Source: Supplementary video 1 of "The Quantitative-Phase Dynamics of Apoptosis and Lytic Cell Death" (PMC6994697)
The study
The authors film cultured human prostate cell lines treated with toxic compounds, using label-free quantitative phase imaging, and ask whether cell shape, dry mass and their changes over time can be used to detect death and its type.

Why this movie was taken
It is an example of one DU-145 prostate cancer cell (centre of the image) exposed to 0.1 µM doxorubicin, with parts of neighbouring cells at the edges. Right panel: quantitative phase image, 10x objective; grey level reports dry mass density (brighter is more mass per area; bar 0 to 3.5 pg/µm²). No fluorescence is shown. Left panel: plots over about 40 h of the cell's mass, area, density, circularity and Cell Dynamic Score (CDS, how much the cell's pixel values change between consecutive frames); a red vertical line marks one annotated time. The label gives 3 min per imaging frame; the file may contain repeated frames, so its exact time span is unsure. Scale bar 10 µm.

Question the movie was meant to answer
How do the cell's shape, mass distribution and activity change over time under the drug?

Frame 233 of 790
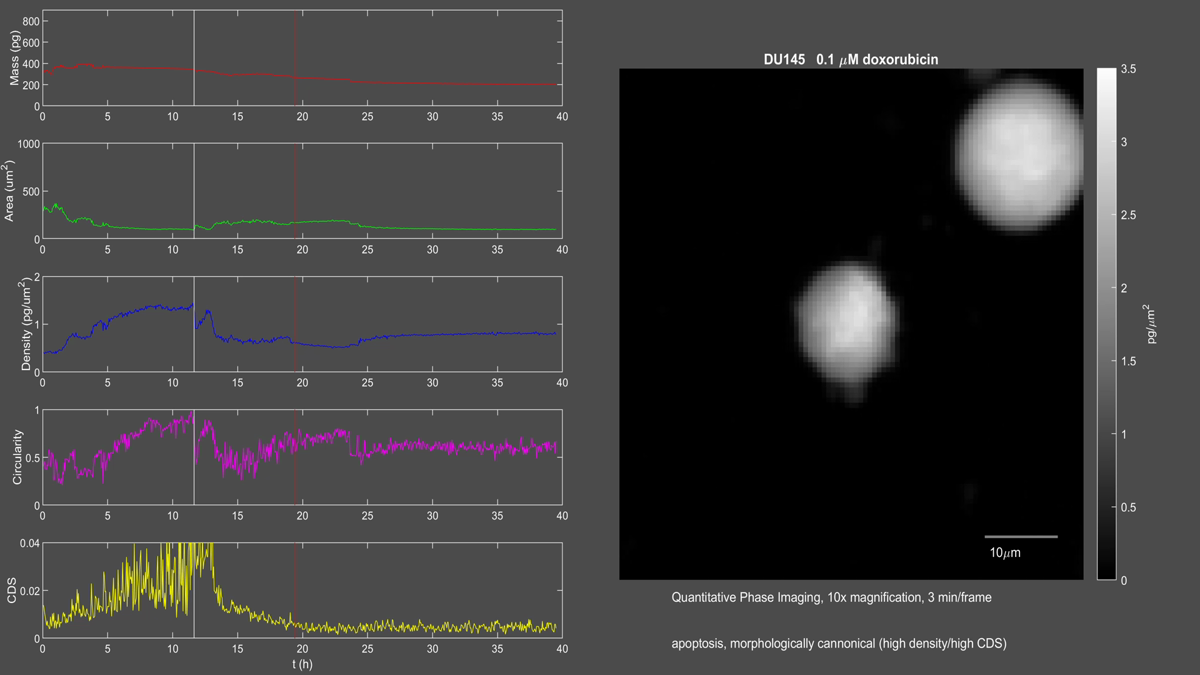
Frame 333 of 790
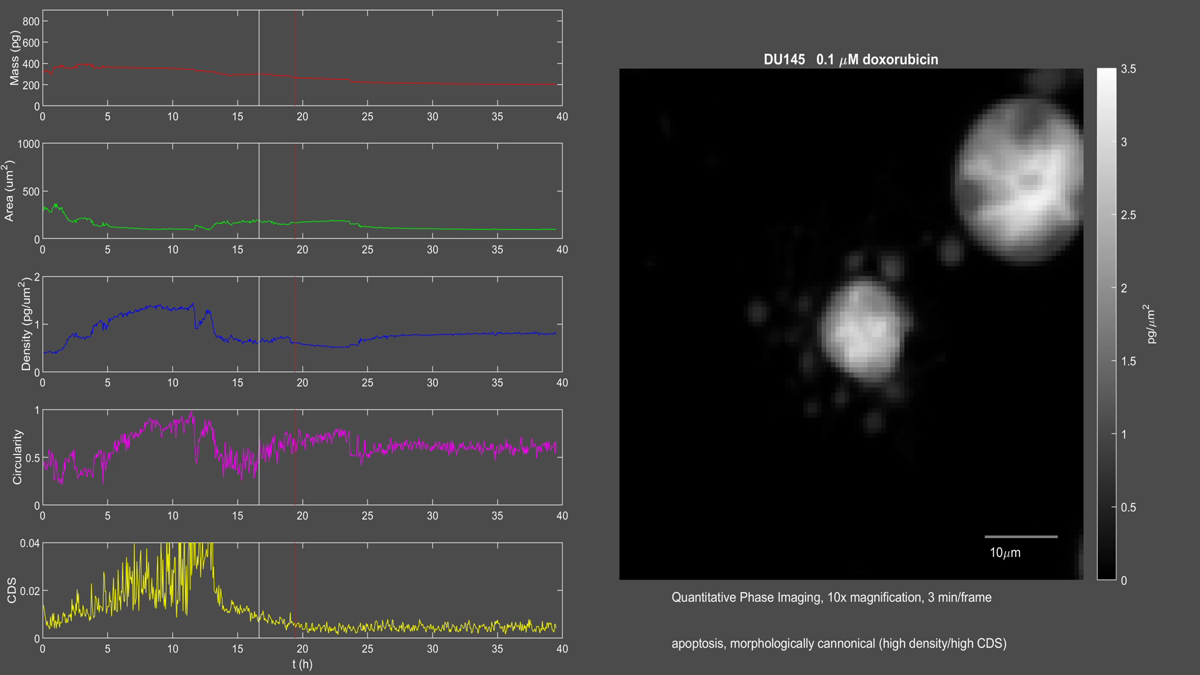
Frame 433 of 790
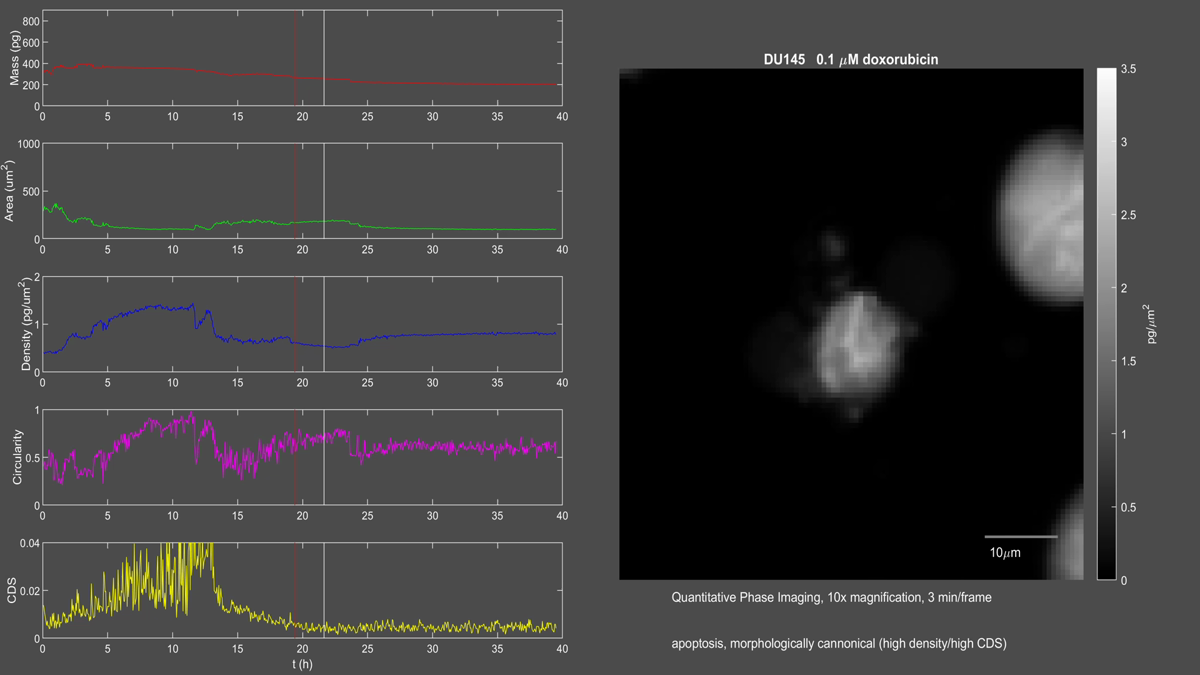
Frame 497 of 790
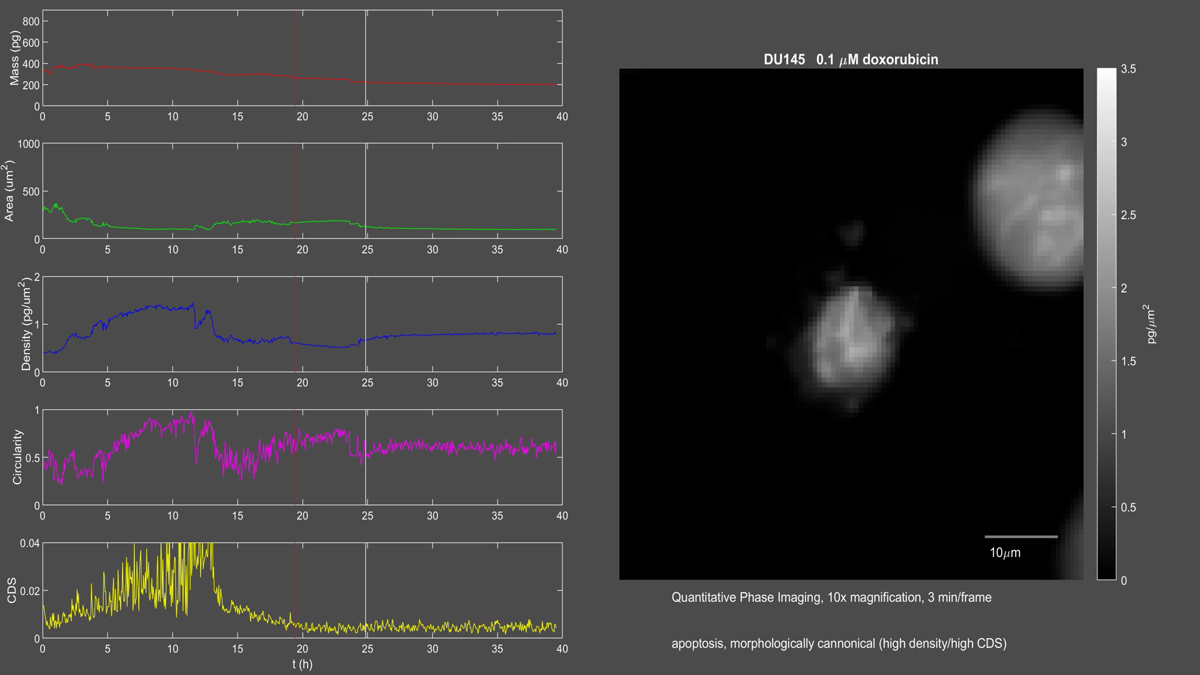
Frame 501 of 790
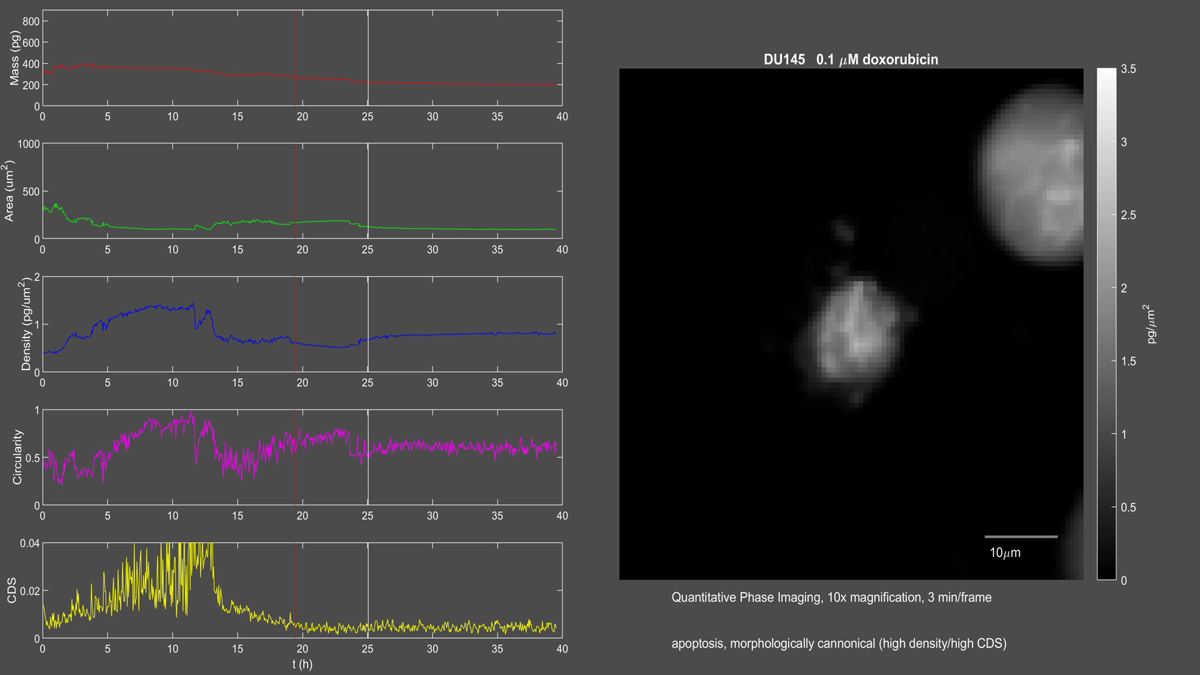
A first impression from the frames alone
Most apoptotic bodies vanish as the balloons appear; they may be connected blebs that feed membrane into the balloons. Seen: about a dozen small bodies surround the core at frames 338-361. By frames 383-406 most are gone and smooth dilute balloons occupy the flanks, including the side where many bodies sat, while one or two bodies persist to the end. Established: beaded membrane protrusions can still be continuous with an apoptotic cell. Inference: many 'bodies' may never have been separate, so entering water could unfold them into balloons. Alternatives are synchronous lysis of separate bodies, fusion, drift, or dilution below detection. This would bear on counting small bodies as completed fragmentation.

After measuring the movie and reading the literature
One bead joins a swelling corpse; others persist
In one dying cancer cell most small surrounding beads are lost around the time its membrane fails; the largest one on the left is seen joining the cell where a faint balloon then appears, but a second balloon grows without beads and several beads remain.

What cannot be tested comes first: phase images at 10x do not show whether a bead shares membrane or cytoplasm with the corpse, and only one cell was filmed this way. A membrane label, or photobleaching of cytosolic dye between bead and core, would decide.

After blebbing, this DU-145 cell is a compact core with about 13 small bodies around it. Passing debris leaves within one or two kept frames, yet bodies hover near the core for hours, and stretched images show strands and beaded chains between them. Tethering or sticking is well supported.

The disappearance is real, but its timing depends on the threshold. Bright bodies fall from 13 to about 6 before frame 381; a lenient count stays at about 15-17 until 379 and then halves by 405-415, as the core loses mass and the authors mark rupture, near frame 388.

Of 8 bodies followed from frame 359, one is measured merging: the outer left body moves from 105 to 85 px from the core centre, and the dip between it and the core vanishes at 377. That flank turns smooth and dilute at 383. Two more are lost into the same flank without a resolved merger, four persist after rupture, and one is lost to tracking. So the claim holds for some beads on one flank, not for most.

Two measurements speak against beads feeding balloons. Flank mass does rise before rupture, but the core loses 10.9 pg while the ring gains 7.0 pg, and the bottom rises as well, so core bulging is enough. And the left outline hardly expands. The upper-right balloon grows from core surface that no body enters, expands until 471 and collapses by 473. I read it as a blister of the core.

The best reading is secondary necrosis of a corpse with attached beads, of which a few rejoin it while others fade in place or remain. Retraction along a tether, fusion of sticky separate beads, and lysis in place remain open.

The paper already states that apoptotic bodies fuse before secondary necrosis, without tracking any, and its Fig. 7 shows another cell with two unremarked side balloons. The other movie has no bodies and cannot test it. Blebbing followed by ballooning, strung beads and regathering of tethered bodies are known separately. What is left is one measured merger and its timing: a modest case of a known kind.

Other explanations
1. Separate sticky bodies fuse with the corpse (the paper's own statement). For: one clear merger. Against: strands suggest earlier connection. Cannot be separated from retraction along a tether at 10x; about 35%, a form of the best reading.
2. Bodies lyse or dilute in place. For: the dim count falls within minutes of the core's loss; the upper-left body fades over hours without moving in. Against: the outer left body clearly merges first. About 35% as the main route for most bodies.
3. The core bulges and engulfs or hides bodies. For: core mass loss matches flank gain; a few dim specks are seen on the left after the balloon subsides. Against: far fewer than the original 8 lumps. About 20% as a contributor.
4. Drift away. For: a few objects cross the field, and the upper outer body moves outwards. Against: no exodus seen at 371-389. About 7% for most bodies.
5. Focus or display artefact. Against: persistent bodies and balloon edges stay sharp. Under 5%.

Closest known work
Nearest in idea: PMC6994697 (source, opened), which says apoptotic bodies fuse before secondary necrosis. Left as new: one measured merger and its timing against the balloon.
PMC4876976 (passages opened): blebbishields; tethered apoptotic bodies are tied together to rebuild a cell. Same: bodies regather. Differs: survival, not lysis.
PMC5216131 (passages opened): DFNA5/GSDME cells show blebbing and ballooning; without it they break into small bodies. Differs: bodies not followed into balloons.
PMC4490561 (passages opened): beads-on-a-string in monocytes, sheared into bodies. Differs: release.
PMC12401683 (passages opened): NINJ1 governs rupture of apoptotic bodies; supports lysis in place.
PMC8720079 (passages opened): GSDME and dextran passage; no bead fate.
PMC6288192, PMC9047449: abstract openings only.

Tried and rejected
- Left-flank mass rise as evidence for merging: rejected after a core and sector check.
- An automatic track (id 71) first taken for the large outer left body was a different, inner blob; replaced by a dedicated measurement.
- Automatic linking of all bodies: 120 short tracks in 325-459; links jump in 6 min steps.
- One count threshold: two give different timing, both reported.
- Upper-right sector mass: mixed with persistent bodies, replaced by edge position.
- Exact mass balance: the display clips background at zero.
- First automatic search for the red line failed; the second worked.

